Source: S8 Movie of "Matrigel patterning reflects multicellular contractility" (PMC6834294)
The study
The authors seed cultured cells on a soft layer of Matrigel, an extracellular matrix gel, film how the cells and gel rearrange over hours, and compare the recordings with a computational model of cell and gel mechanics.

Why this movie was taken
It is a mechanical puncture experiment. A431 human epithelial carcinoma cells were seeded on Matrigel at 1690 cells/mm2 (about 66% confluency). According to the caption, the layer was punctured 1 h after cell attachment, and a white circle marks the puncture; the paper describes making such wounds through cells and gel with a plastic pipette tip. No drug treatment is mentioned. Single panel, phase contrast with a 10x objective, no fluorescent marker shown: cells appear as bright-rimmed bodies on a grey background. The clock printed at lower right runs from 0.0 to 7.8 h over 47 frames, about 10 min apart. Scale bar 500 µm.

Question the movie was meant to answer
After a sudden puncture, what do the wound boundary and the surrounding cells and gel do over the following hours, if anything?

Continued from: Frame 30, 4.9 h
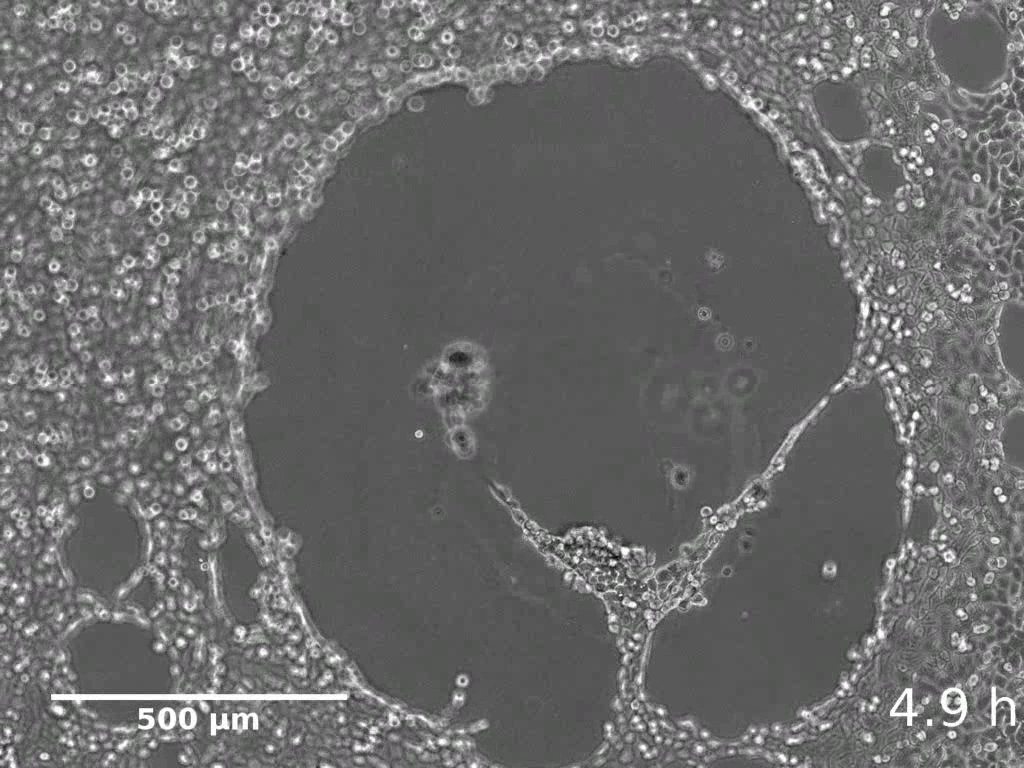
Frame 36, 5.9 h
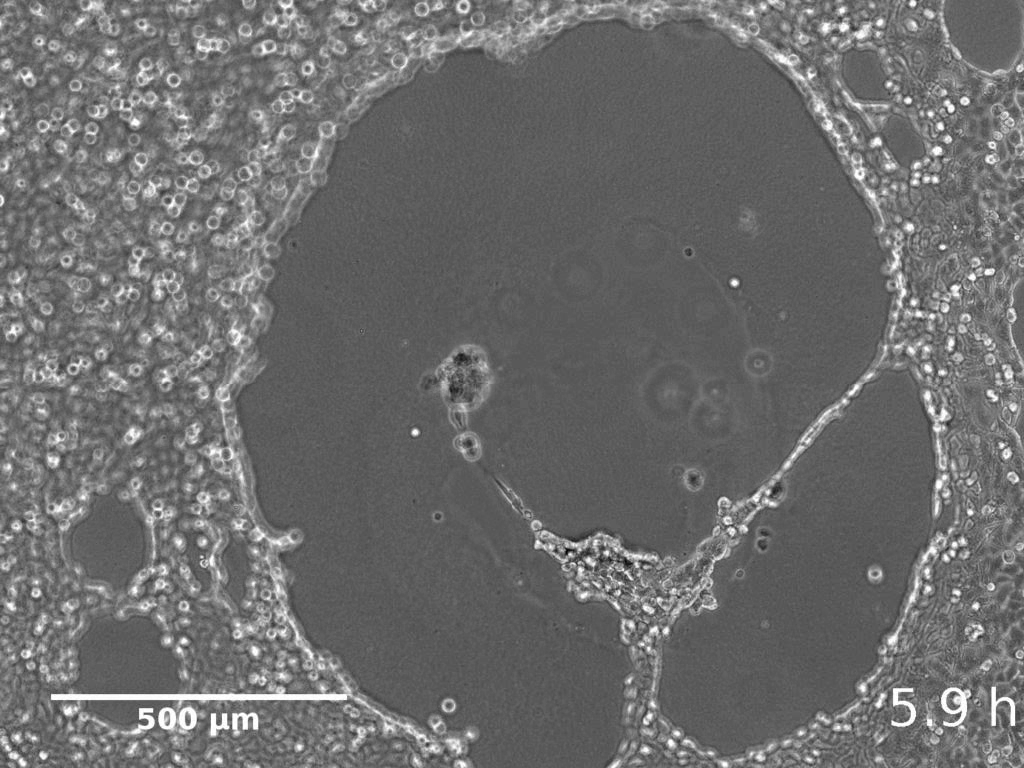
The sheet and gel keep retracting at about the same rate: the wound widens by roughly 75 µm in 1.0 h, to about 1,200 µm. Resistance has therefore not yet stalled it. Nearly five hours of motion with no fresh cut fits continuous actomyosin pulling on a yielding gel far better than stored recoil. Upper and right rims retreat most, while the separate cell mass in the clearing stays nearly still. Behind the right rim, one small gap closes and the upper two shrink. Cells there draw into a narrower, smoother edge, either pulled along it or aligned by a contractile cable.

The island's tail is reduced to a fine thread as its cells gather into the main body. The thread's far end stays nearly put and lies in line with the bud of the cell mass, so it is probably a stretched cell process or matrix strand still anchored to that mass or to the gel beneath it. The island itself flattens into the three-way junction, and the right strand thins to almost single file near the rim as its outer anchor recedes. Both tethers hold; no rim cells crawl inward.

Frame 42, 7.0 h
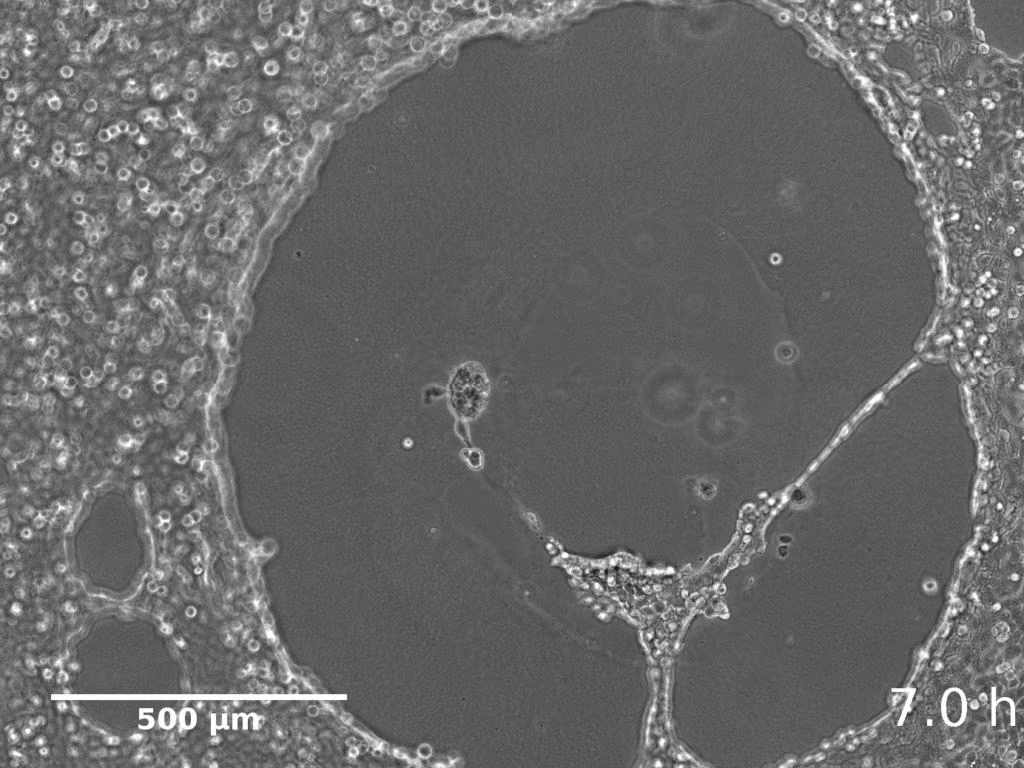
The sheet and gel are still pulling the wound open with no sign of stalling. It widens by about 90 µm in 1.1 h, to roughly 1,300 µm, and the right rim accounts for most of it. Contraction still outpaces resistance although the tissue keeps compacting: the slit beside the left rim closes, two gaps behind the right rim shrink, and the left edge smooths into an even band.

On the right of the clearing, particles and a faint curved line move outward together, and one particle near the lower-right rim gains on that rim. The line is probably the edge of a residual gel film that the cells are hauling in. A similar faint line left of the island stays put, so any film there is not being moved.

The receding right rim draws the island and its junction after it by 20-40 µm through the near-single-file strand, which pulls the rim into a cusp. The lower bridge narrows. The thread between island and cell mass shortens to a single spindle-shaped cell on a very faint line; whether the link broke is unclear. No rim cells crawl inward.

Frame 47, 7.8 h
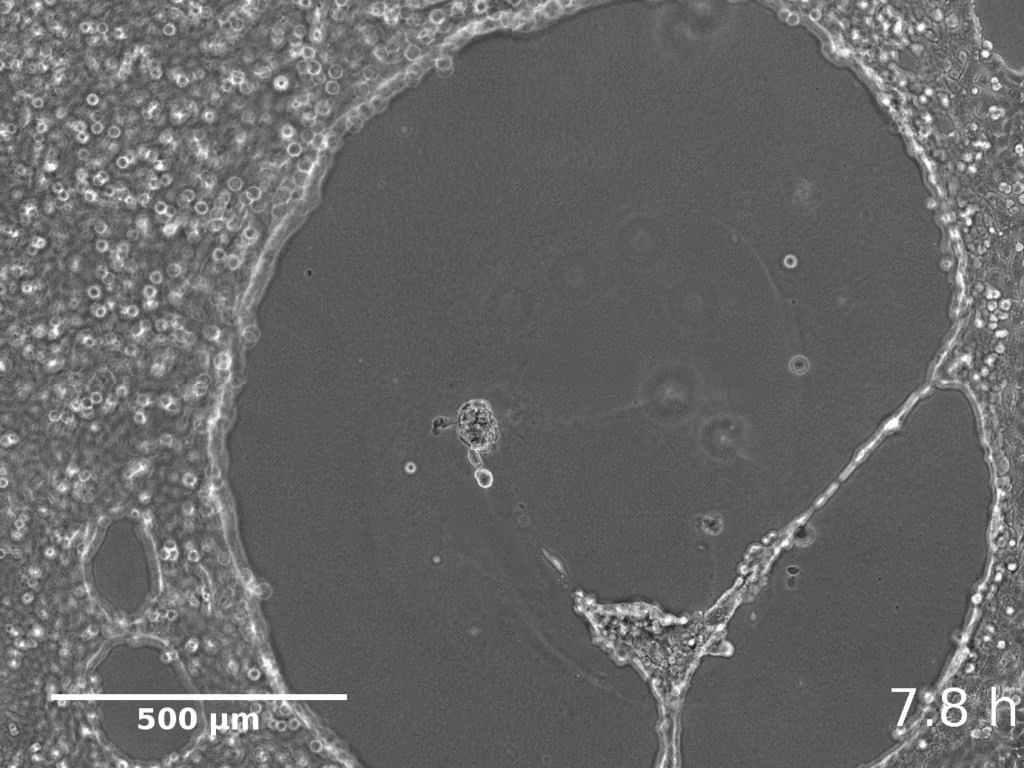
The sheet and gel are still pulling outward when the record ends, almost 7 h after the cut. The left-right span grows by only about 20-30 µm, to roughly 1,320 µm, but most retreat is now along the upper and lower-right rims, by about 40-50 µm each relative to distant gaps. The lower rim leaves view, so whether total opening slows is uncertain. Two gaps behind the right rim shrink further, and the particle near the lower-right rim reaches it, supporting a gel film being hauled in.

The island is drawn toward the lower bridge, its outer flank furthest, by about 60 µm, so it also shortens and packs tighter. It leaves behind the spindle-shaped cell and a trail of fragments on the line to the cell mass, so that third link now carries little or no load. The right strand stretches by roughly a tenth into elongated, single-file cells, yet both main tethers hold, probably through cadherin junctions.

Across the record, sustained contraction on yielding gel best explains the widening; no crawling closure appears.

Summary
A431 cells and soft Matrigel act as one tension-bearing sheet: cells grip the gel, probably through integrins, hold neighbours at cell-cell junctions, and pull. Round cells at 0.0 h spread by about 0.6-0.7 h into a nearly continuous, perforated sheet. The puncture appears at 1.1 h as a ragged wound roughly 700 µm across, with a cell island and two curved flaps left inside.

The surrounding sheet then retracts for almost 7 h. The wound spans about 740 µm at 1.2 h, 950 at 2.8 h, 1,130 at 4.9 h and 1,320 at 7.8 h. Left-right opening slows from about 160 to about 65 µm/h, but the opened area grows at a fairly steady 0.13-0.18 mm²/h, from 0.5 mm² to at least 1.4 mm² where the view cuts it off. Small nearby gaps close as tissue compacts, and the rim becomes smooth, while one uncut gap beyond the upper-right rim triples in area between 1.2 and 4.9 h. The island gathers into a junction whose two main tethers stretch and thin; a third link, to a flap that balls up, fades. Sustained actomyosin contraction on yielding gel is the likeliest driver, but no forces were measured.

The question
After the puncture, the boundary moves outward, the wound nearly doubles in width, and it does not close. The 1.2, 2.8, 4.9 and 7.8 h frames show this clearly. Neighbouring cells retreat with the rim, crowd together and line the edge, and no crawling closure appears.

For the gel, the answer is partial. Particles and a faint line moving with the rim (4.9-7.8 h) suggest that residual gel is hauled along, but the gel is unlabelled. Contraction as the cause is inferred here, from one wound with no inhibitor. Companion movies of this study support it: unpunctured A431 layers at a similar density (1600 cells/mm2) open and enlarge gaps by themselves, blebbistatin or Y27632 slows that opening, and a denser layer (2680 cells/mm2) stays closed. So this perforated layer may have opened somewhere even without the cut; without a matched unpunctured field, the puncture's share is unknown. In MDCK cells on Matrigel, blebbistatin and Y-27632 also block gel deformation [PMC4571640]. The rim leaves view late, and I could not identify the caption's white circle in the frames I saw.

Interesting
1. Large openings grow while small ones close: outside the wound, bare area falls from about 0.11 to 0.03 mm², partly because tissue leaves view, yet one larger uncut gap widens. The unpunctured companion coarsens the same way. Opening may need a minimum size, or big openings may squeeze small neighbours shut. In keratinocytes, contraction closes non-adhesive gaps 100 µm wide but not 200 µm wide [PMC4309897]. Confidence is high for the observation, low for the cause. Test: make graded holes through cells alone or cells plus gel, with beads in the gel.

2. The rim becomes a smooth band of aligned cells by 4.9 h. It could be a contractile actin cable, stretched cells or a curled gel edge. A cable would normally help close a wound, so outward pull may overpower it; active myosin also collects at the edge of MDCK sheets on Matrigel [PMC4571640]. Confidence is moderate. Test: image actin, myosin and laminin, then laser-cut the rim.

3. The right tether thins to nearly single file yet holds for hours, while the link to the other flap fades. Cadherin junctions may reinforce under load, or a hidden matrix strand may carry it. Confidence is high for tension, low for its carrier. Test: cut the strand and measure recoil; block E-cadherin; label matrix.

